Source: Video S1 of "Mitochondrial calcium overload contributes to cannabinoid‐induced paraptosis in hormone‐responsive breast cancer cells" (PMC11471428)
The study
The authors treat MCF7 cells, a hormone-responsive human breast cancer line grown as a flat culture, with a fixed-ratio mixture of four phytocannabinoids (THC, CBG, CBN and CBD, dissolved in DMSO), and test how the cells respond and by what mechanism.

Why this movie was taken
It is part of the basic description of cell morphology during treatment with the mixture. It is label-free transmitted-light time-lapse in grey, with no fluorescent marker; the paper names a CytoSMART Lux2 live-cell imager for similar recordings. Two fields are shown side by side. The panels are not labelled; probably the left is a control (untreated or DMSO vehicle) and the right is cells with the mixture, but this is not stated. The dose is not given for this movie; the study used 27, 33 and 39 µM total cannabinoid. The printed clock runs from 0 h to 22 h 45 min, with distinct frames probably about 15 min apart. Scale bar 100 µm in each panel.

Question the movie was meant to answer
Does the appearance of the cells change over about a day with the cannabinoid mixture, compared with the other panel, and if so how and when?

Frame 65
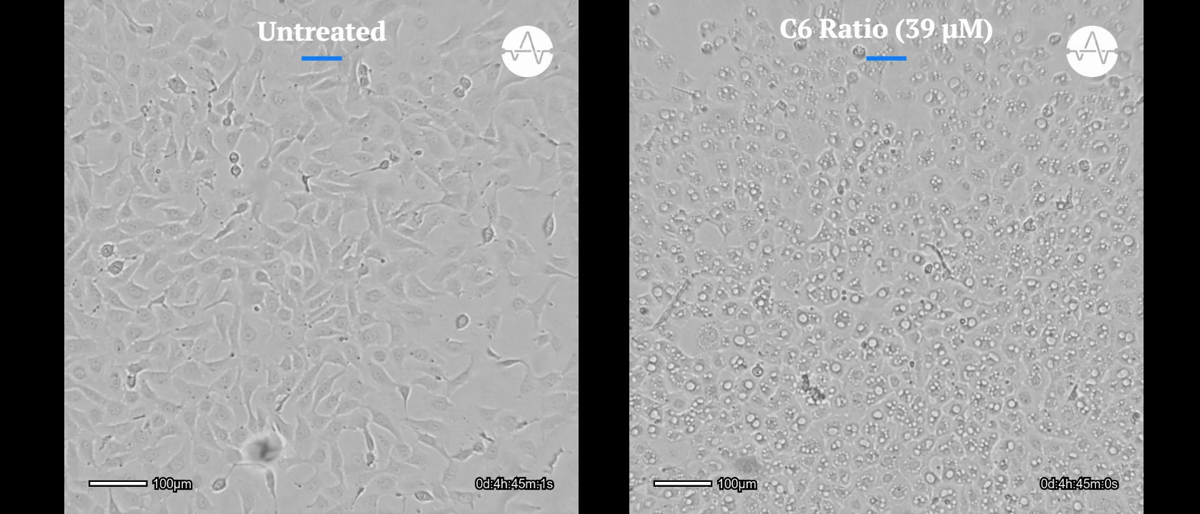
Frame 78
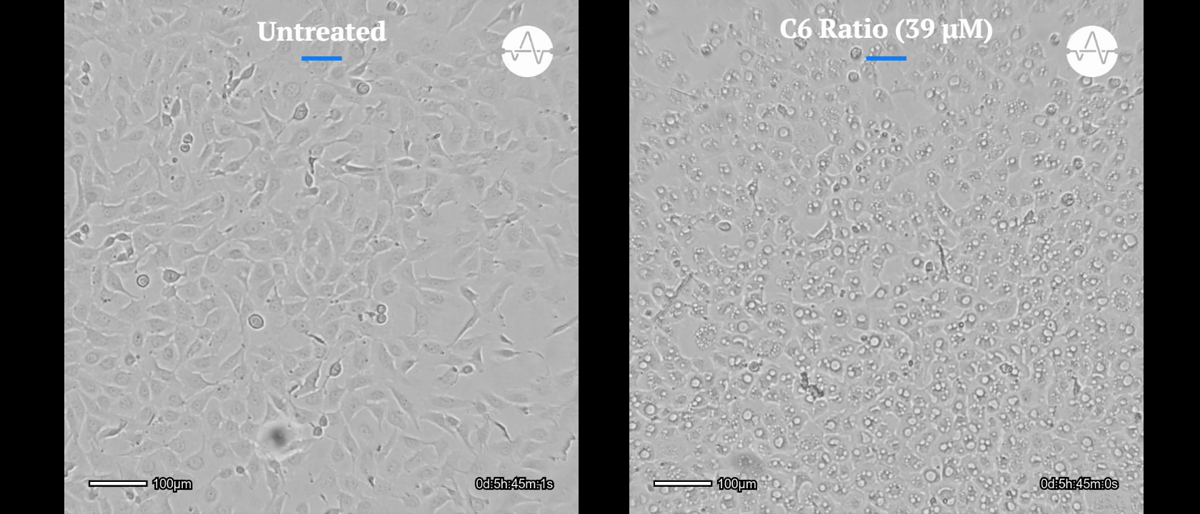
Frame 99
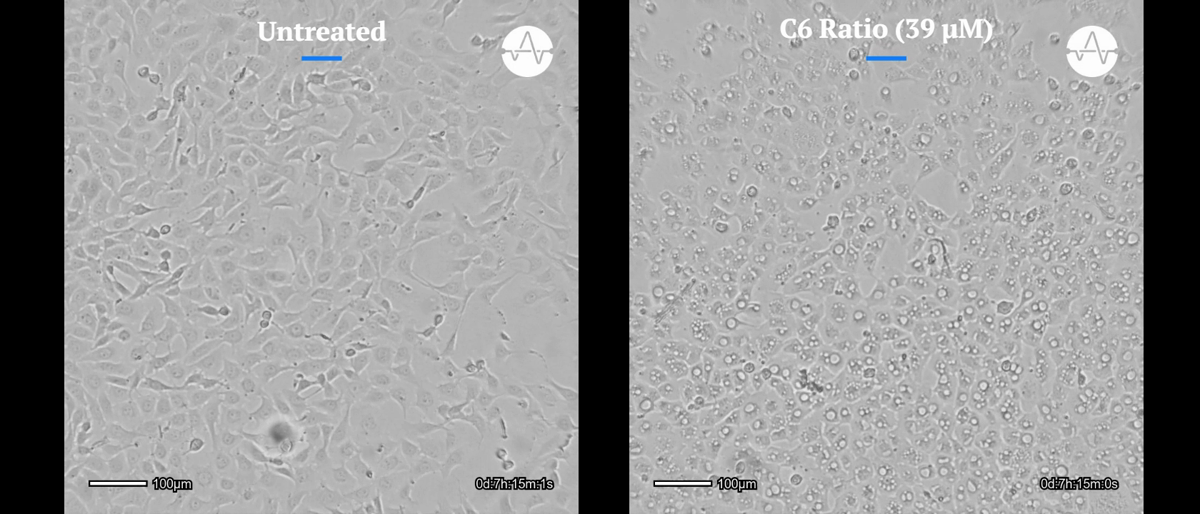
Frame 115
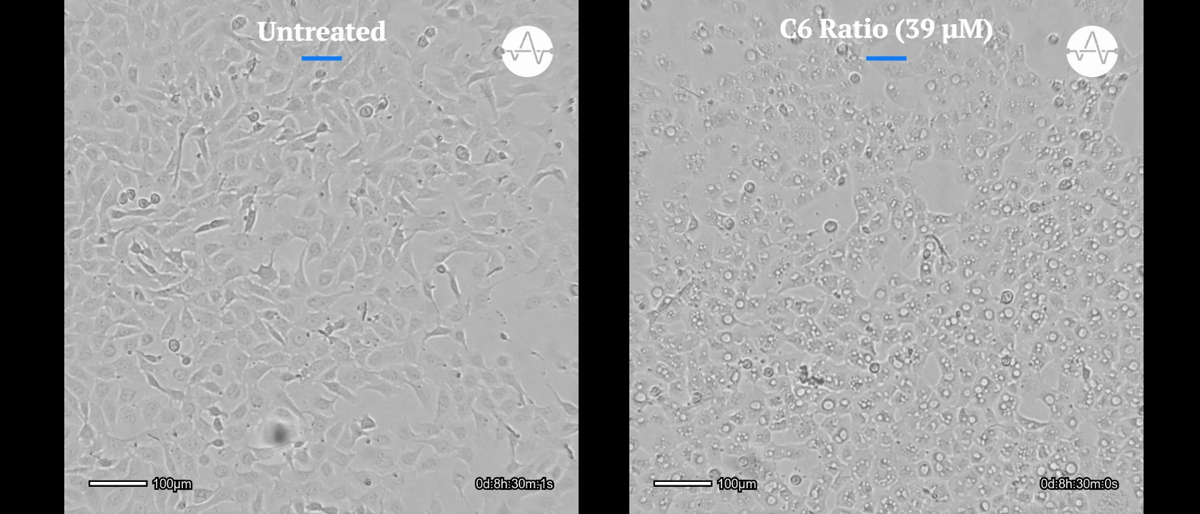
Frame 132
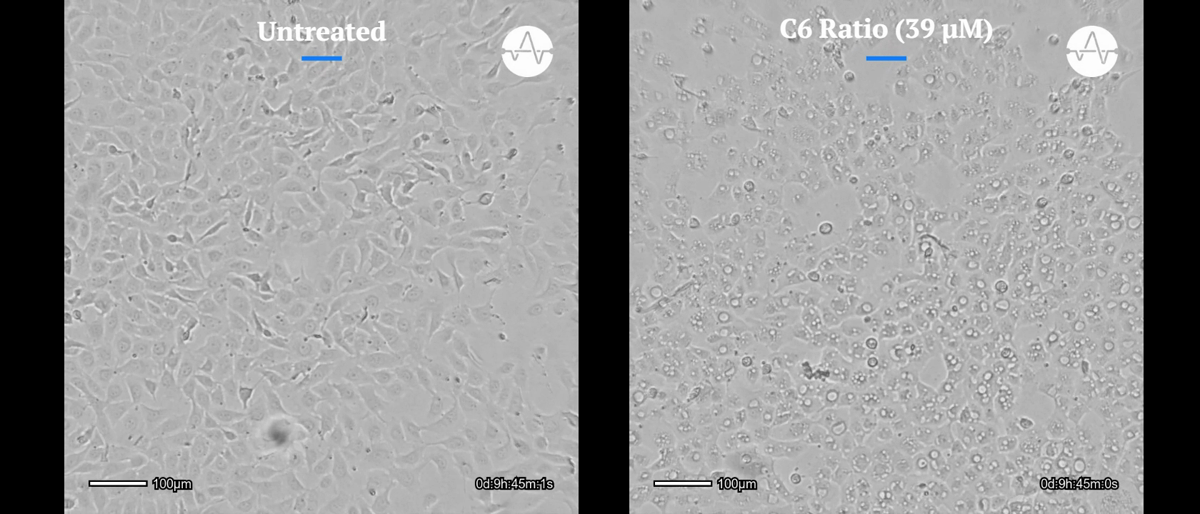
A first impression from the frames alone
Local vacuole load and local break-up do not match: the densely vacuolated lower region opens later. Frames: at about 3 h 45 min to 4 h 45 min refractile vacuoles look more crowded in the lower, denser part. The first gaps appear from about 5 h in the central and upper part, and gaps in the lower, denser region become clear only from about 8 h 30 min to 10 h 15 min. Inference: if swelling directly broke the sheet, the most vacuolated region should fail first. Cell density and neighbour contacts may set when a region breaks, with vacuolation needed only as a background condition or running in parallel. Cell density and a possible focus tilt confound the comparison.

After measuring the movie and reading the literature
Sheet opens unevenly; vacuole mismatch mostly contrast
In one recording of drug-treated breast cancer cells the upper sheet opens holes about two hours before the lower sheet (6 of 12 upper holes but 1 of 7 lower holes by 8 h), while the lower sheet's seemingly heavier load of bubble-like vacuoles is largely explained by stronger image contrast and slightly closer packing.

What cannot be settled comes first. The pattern rests on one field, and the only independent treated field does not show it: in S2, five upper and five lower gaps open at the same time (medians 11.0 and 10.75 h, p = 0.52). Video S3 reuses the S1 recording. Why gaps open was not tested.

In S1 the timing half of the finding is real. Of 19 persistent gaps, 6 of 12 in the upper sheet but 1 of 7 in the lower had opened by 8 h (medians 8.1 and 10.25 h, p = 0.022). The lower sheet later opens as widely, so the detector was not blind there. The split is not sharp: a narrow lower gap is visible at 7.25 h, and first-gap time does not correlate with row across tiles.

The vacuole half mostly does not survive. Image contrast rises about 1.7-fold down the field before vacuoles appear. Dimming the same image by that factor roughly halves the raw vacuole reading, whereas a shape match that ignores contrast is unchanged. The raw lower-to-upper ratio of 1.43 then falls to 1.10 at 3.75 h and 1.19 at 4.75 h. Cells are 1.16-fold denser below, from one eye count of 16 shuffled tiles. Load per cell was thus about equal before gaps opened, which is the first reader's own refuting condition. Against this, the ratio reaches 1.33 at 6 h, and a stricter detection threshold gives a steeper gradient, so a small real excess per cell remains possible. Whether the contrast gradient is optical or reflects thicker cells is unknown; a focus tilt was not demonstrated.

Does density set the break? The lower half is denser and opens later, but a local density proxy did not predict where 16 gaps started (p about 0.4). Vacuole load did not mark gap sites positively: they were vacuole-poor for their rows at 3.75 h (p = 0.001-0.005), not significantly so at 4.75 h, nor in S2's ten events. Flat patches would score this way anyway. With cycloheximide, gaps reach similar area with about half the vacuole area or less, but cycloheximide alone is toxic (Fig. 5B); with DIDS both are low.

The paper's passages and Figs 1, 5 and 9 contain no regional analysis. The nearest other paper opened, on the same mixture and cells, reports vacuoles without regional break-up in the passages read. What is left is uneven opening in one field, with a mismatch that is largely contrast and packing.

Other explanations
1. Density or contacts set when a region breaks (about 30 % as a real contributor). For: the lower half is denser and opens later; S2 gaps appear in a sparse corner. Against: within rows the watershed density proxy does not predict 16 nucleation sites (mean percentile 0.48-0.49, p = 0.41-0.42) and tile partial correlation is 0.05. The proxy over-segments flat cells.

2. Vacuole swelling locally tears the sheet (about 10 %). Against: 16 S1 events sit at row-matched vacuole percentiles of 0.28-0.32 at 3.75 h (p = 0.001-0.005) and 0.41-0.42 at 4.75 h (p = 0.12-0.14). For, or at least not against: several individual events sit at vacuole-rich spots (percentiles 0.77-0.92 at 4.75 h), and S2's 10 events are not significant (0.40, p = 0.15). The test is partly circular because flat patches score vacuole-poor. p values are uncorrected.

3. Gap-making and vacuolation run in parallel (about 30 %, overlaps 1). For: C6 + cycloheximide has 5.6-7.7 % vacuole area against 13.1-16.5 % for C6 in the same movie at 12 h, with gaps of 3.2 and 3.5 %. Against: that field had 0.6-1.0 % gaps beforehand, cycloheximide alone roughly halves viability, and with DIDS both are low (gaps 0.02 % at 22.75 h).

4. The mismatch is real: more vacuolated per cell yet later to open (about 15 %). For: template ratio at 6.0 h. Against: equal per-cell load at 3.75-4.75 h; not repeated in S2.

5. Gap-detector halo bias: unlikely, since the order survives row scaling and direct viewing.

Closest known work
PMC11471428 (source; opened in passages): same recording; no spatial analysis.
PMC7587381 (opened in passages; nearest other): same C6 mixture and MCF-7 line, ER-derived vacuoles; no regional break-up in the passages read. What is left beyond it is only the regional timing in one field.
PMC9763681 (opened in passages): confluence alters drug effect in liver cancer lines; whole culture, no vacuoles.
PMC11525174 (opened in passages): contractility can rupture suspended epithelial monolayers; no drug vacuoles.
PMC13469578, PMC5293820 (search abstracts only): spontaneous holes in MDCK sheets; lectin-driven MCF-7 detachment.

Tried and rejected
- Unscaled texture thresholds for gaps: same order, but contrast-biased, so repeated with scaling.
- Raw LoG vacuole counts: follow contrast and catch cell borders; replaced.
- First template run failed on an empty detection; a stricter version (threshold 0.7) leaves few detections and a steeper gradient, 0.6/0.8/1.4/1.3 % area at 4.75 h, which goes against my reading.
- Earlier informal six-tile count (about 1.4x) withdrawn in favour of 16 shuffled tiles (1.16x).
- Tiles: first-gap time against vacuole load rho 0.27, p = 0.03 (more vacuoles, later gap); spatially correlated and uncorrected. This has the direction the first reader proposed.
- First event test gave NaN for two events in masked rows; repeated on 16. Two edge events were dropped.
- Video S3 as a replicate: rejected, same recording.

